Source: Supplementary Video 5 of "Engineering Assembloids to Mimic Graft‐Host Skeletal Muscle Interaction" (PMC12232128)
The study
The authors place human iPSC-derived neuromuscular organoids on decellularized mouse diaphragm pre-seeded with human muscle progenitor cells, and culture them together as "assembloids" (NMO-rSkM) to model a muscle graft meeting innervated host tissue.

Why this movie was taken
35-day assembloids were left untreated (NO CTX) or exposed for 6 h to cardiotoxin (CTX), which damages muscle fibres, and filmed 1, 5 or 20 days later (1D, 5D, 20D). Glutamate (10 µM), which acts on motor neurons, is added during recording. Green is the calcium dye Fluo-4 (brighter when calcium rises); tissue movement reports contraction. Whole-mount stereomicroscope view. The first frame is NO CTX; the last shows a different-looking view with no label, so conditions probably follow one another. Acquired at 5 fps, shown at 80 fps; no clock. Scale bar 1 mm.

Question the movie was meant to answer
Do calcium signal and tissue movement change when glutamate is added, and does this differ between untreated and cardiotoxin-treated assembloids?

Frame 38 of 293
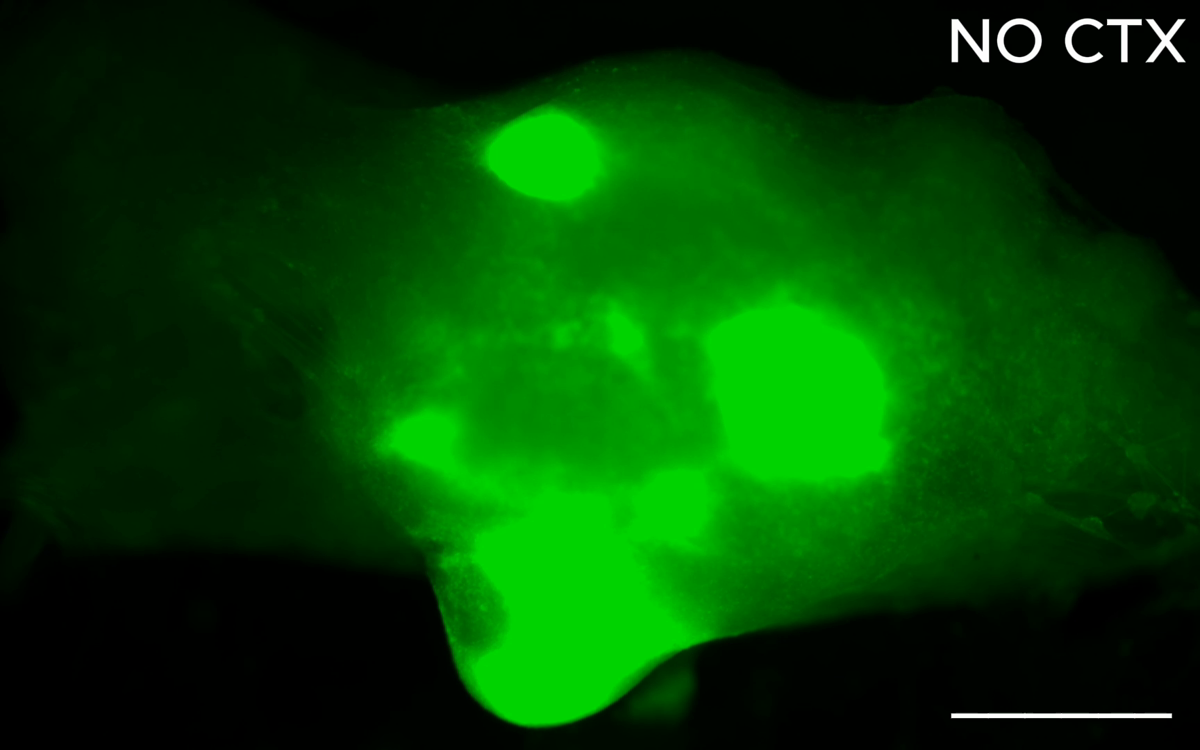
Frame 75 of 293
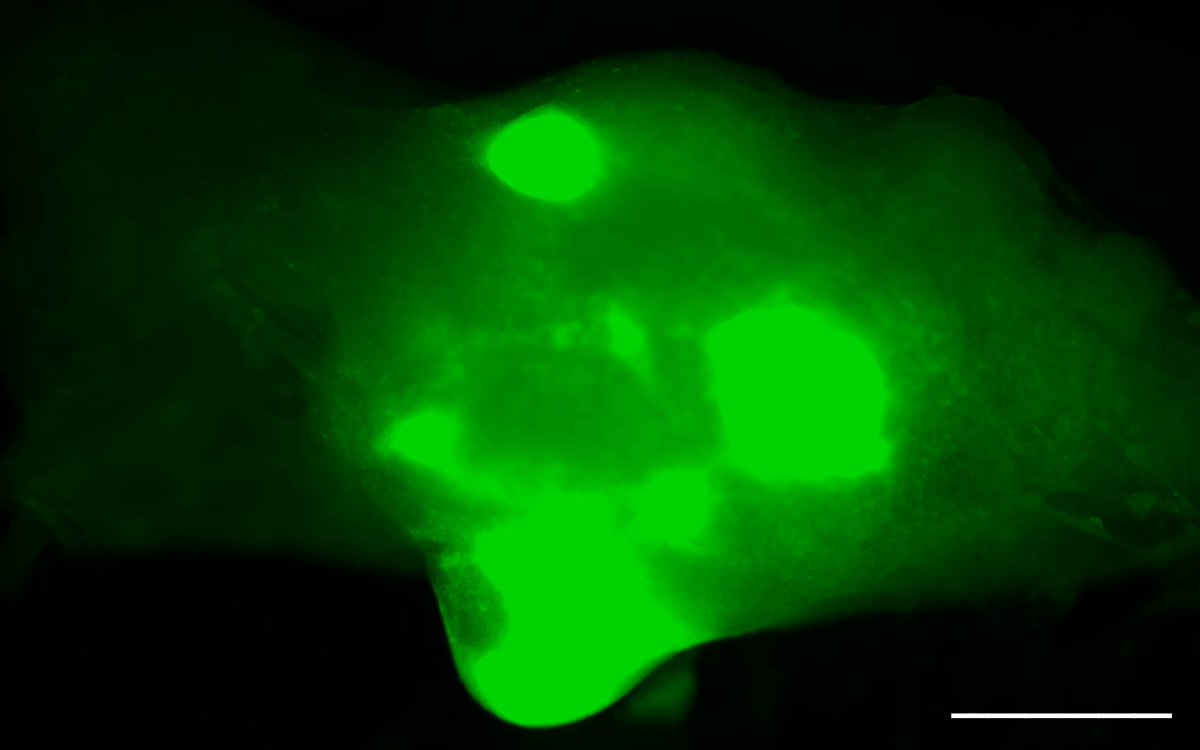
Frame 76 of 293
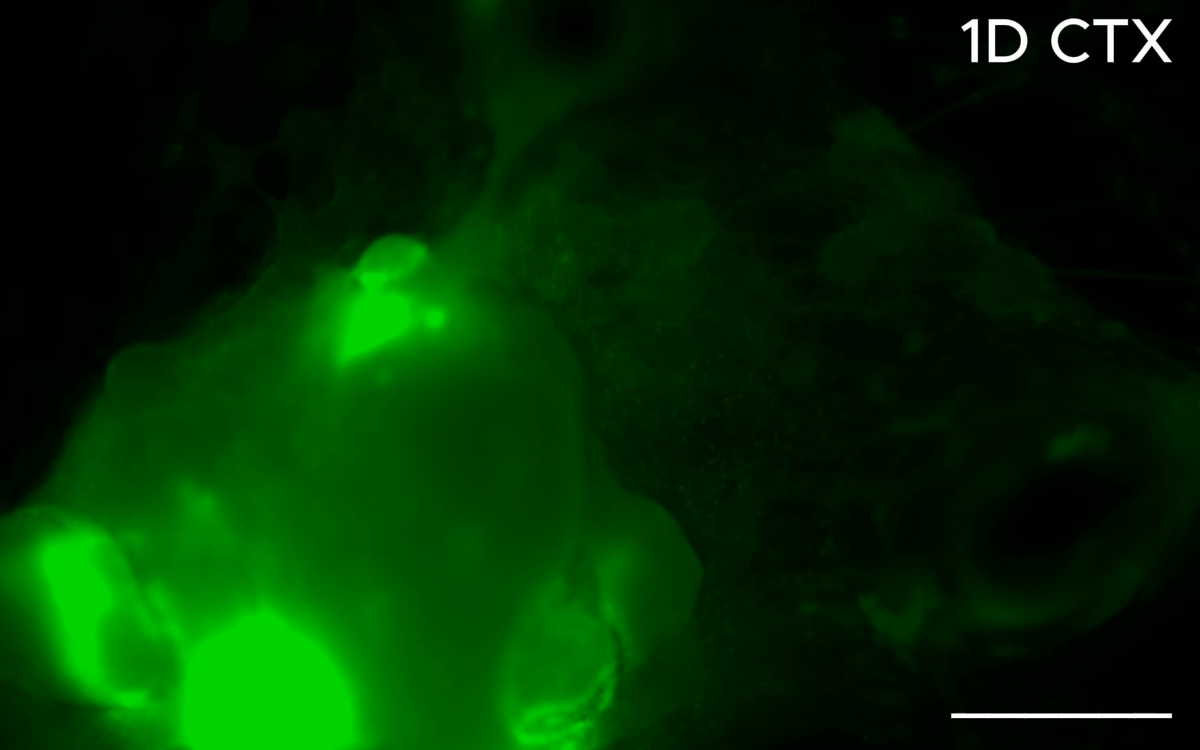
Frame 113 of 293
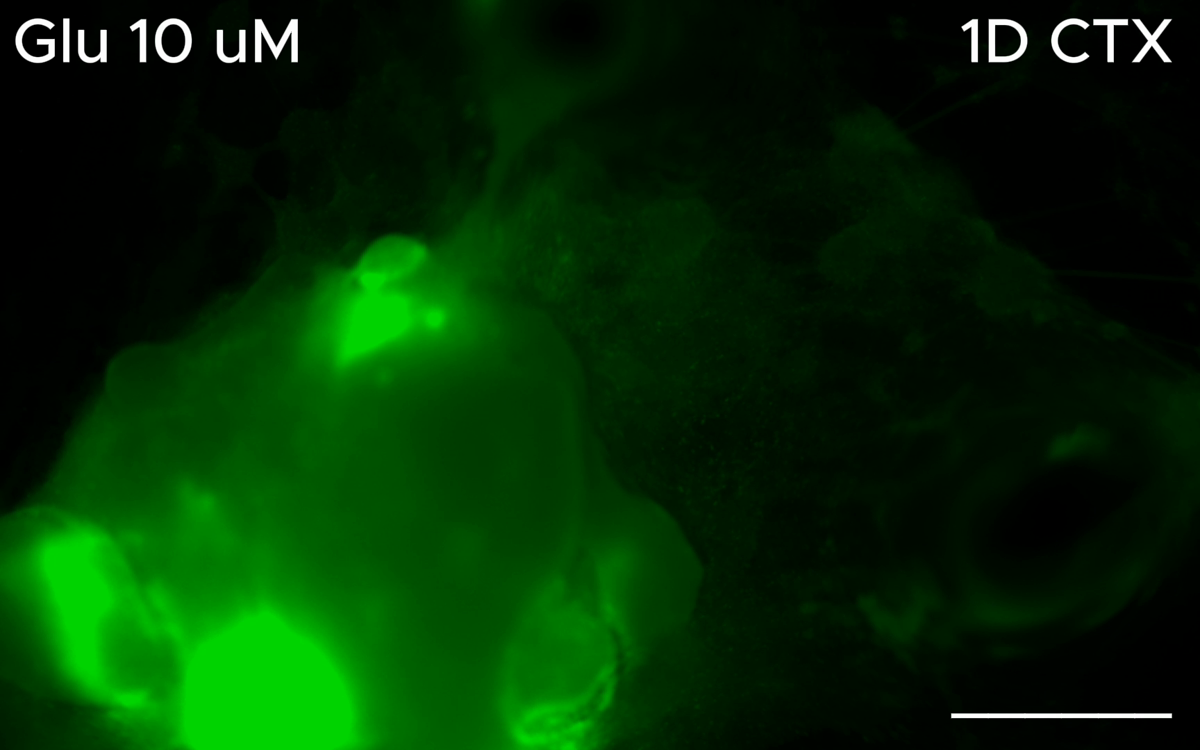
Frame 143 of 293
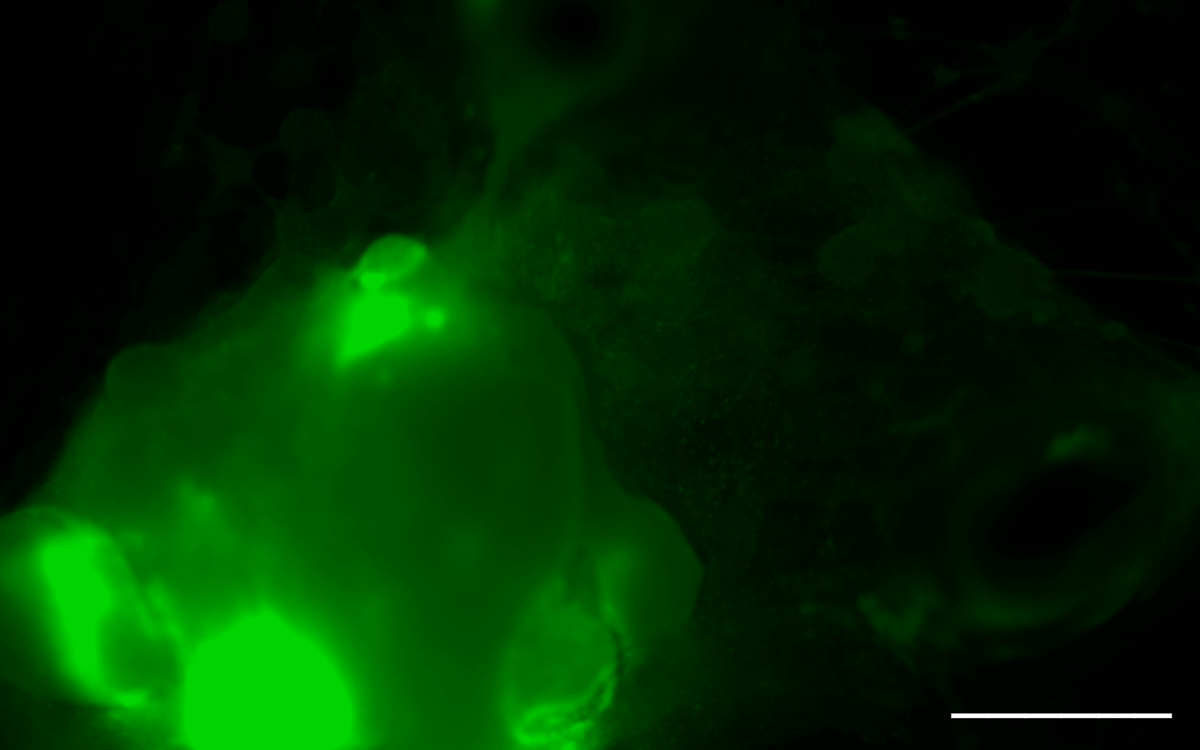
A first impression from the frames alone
Regions that brighten most with glutamate are not the ones that brighten with acetylcholine. Seen (notes): glutamate raised Fluo-4 by about 8% among strands on one side of the untreated sheet and by 2-5% in part of the 20-day band. In the companion acetylcholine movie of the same tissues, these regions did not brighten. Known: if glutamate acts through motor neurons and acetylcholine release, the glutamate-responsive muscle should be a subset of the acetylcholine-responsive muscle. Inference: the glutamate responders may be neurites, glia or non-muscle progenitors with their own glutamate receptors, so the signal need not report neuromuscular transmission. Desensitized or blocked junctions, drug order, and focus change are alternatives.

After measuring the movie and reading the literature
Glutamate and acetylcholine can light up different regions
In one of three lab-grown human nerve-muscle tissues, the area whose calcium rises after glutamate hardly overlaps with the area that rises after acetylcholine; in a second, recovering from injury, about half of it overlaps, and in a third nearly all of it does, and why is unknown.

If glutamate works by firing motor neurons that release acetylcholine, muscle that answers glutamate should also answer acetylcholine. The first reader noticed that it seems not to. The cause cannot be tested here: there is no swapped drug order, and no block in the sample concerned. What can be tested is the pattern, and it holds fully in one of three assembloids, partly in one, and not in one.

I registered the glutamate movie to its acetylcholine companion; the same tissues appear in both. In the untreated assembloid, of 156 measurable tiles 23 brighten with glutamate (lower right, 3-13%), 33 with acetylcholine (mostly the top) and none with both; a looser cut would admit up to two edge tiles. Noise in the same measure is mostly below 0.5%. The rise is local, starts at frame 15, decays, and survives local registration. In the 20-day assembloid 13 of 27 glutamate tiles also answer acetylcholine and the maps are not significantly opposed. One- and five-day samples give no glutamate response. In the untreated assembloid of Videos 2 and 3, 272 of 273 glutamate tiles also answer acetylcholine.

Movement adds something. The glutamate patches hardly shorten when they brighten, and are stretched under acetylcholine, by about 1% (untreated) and 3% (20 days). A cruder strip measure suggested 1.5% shortening under both drugs, which I trust less. Motion is therefore not the source of brightness, but weak or isometric muscle would look alike, and in the 20-day band stretch could hide a small acetylcholine rise.

Bungarotoxin removes the glutamate rise in Video 2, organoid dome included. The paper reports the same, and no glutamate response in nerve-free muscle. That is against direct reception by glia or neurites, but it was not shown in the sample with separate maps. Acetylcholine responses are often one-sided in organoid-bearing samples, yet cover 87% of the one organoid-free sheet. I favour acetylcholine having failed to excite part of the receptive muscle in that take (about 55%, inferred). Near-synchronous onsets without a front speak against slow delivery. A non-muscle source stays at about 20%.

The paper averages chosen myogenic regions and, in the figures I opened, never compares where each drug acts; Fig. 4 and the supplementary figure images were not opened. The nearest paper opened, PMC6516829, found glutamate responses in fibres near motor neurons with a muscle-restricted reporter. I found no report of separate maps.

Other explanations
1. Neurites, glia or progenitors with their own glutamate receptors (about 20%). For: Glu patches brighten without clear shortening and only stretch under ACh; in Videos 2/3 the strongest Glu signal is on the organoid dome where ACh is weak (rank correlation -0.20). Against: 272 of 273 overlap there, and bungarotoxin removes the Glu rise, dome included - but with no positive control after BTX, and in another sample. Weak or isometric contraction need not shorten a patch. 
2. Desensitisation or drug order (about 20%, counted in the favoured 55%). For: ACh/Glu baseline 0.945 in NO CTX, compatible with ACh second. Against: 1.14 at 20D and 1.41 at 5D, so brightness does not give order; the Glu patch baseline is not left raised (0.953). 
3. Spontaneous burst coinciding with addition (about 15%): one take per drug, not excluded. 
4. Muscle directly sensitive to glutamate (about 5%): PMC12739552. Against: rSkM gave no Glu response in the source paper. 
5. Focus, jolt or motion artefact (about 5% in NO CTX; 10-15% for the 20D edge strip). For: a focus-measure step of several per cent coincides with the NO CTX rise. Against: the rise is regional, decays, survives local registration, and larger movement of the same patches under ACh gives almost none.

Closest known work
Nearest, passages opened: PMC6516829: human 3D muscle with motor neurons; 50 uM glutamate gives calcium transients in muscle fibres close to motor neurons and none in muscle alone; 10 uM ACh also tested; transmission blockers stop it. Same: Glu response is local and attributed to nerve. Differs: muscle-restricted GCaMP; no Glu-only region in the passages read. Left as new: within one assembloid, registered Glu and ACh maps that hardly overlap (1 of 3 samples). 
PMC12739552 (passages opened): human primary myoblasts express GluR3 and respond to glutamate (intracellular sodium); no nerve, no ACh map. 
Search abstracts only, not opened: PMC6770210 (glutamate at vertebrate junctions), PMC9535682 (glutamate receptors in reinnervation), PMC5798932 (terminal Schwann cell calcium via P2Y1). 
Five searches gave no paper comparing the two response maps in one neuromuscular organoid.

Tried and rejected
Optical-flow divergence in a narrow strip gave about -1.5% (apparent shortening) in the NO CTX Glu patch under both drugs; it goes against the no-shortening reading, but it persisted, was next to a tissue edge, and was not reproduced by the tile-based affine fit over a larger area, which I prefer. Onset maps, sought for a diffusion front, showed no clean front, against the delivery account. Baseline ratio, sought for drug order, was inconsistent between samples. Two scripts gave no printed output and one failed; only the picture of a check is used. The 20D 97th-percentile Glu trace does not decay because of edge tiles, while the patch mean does.

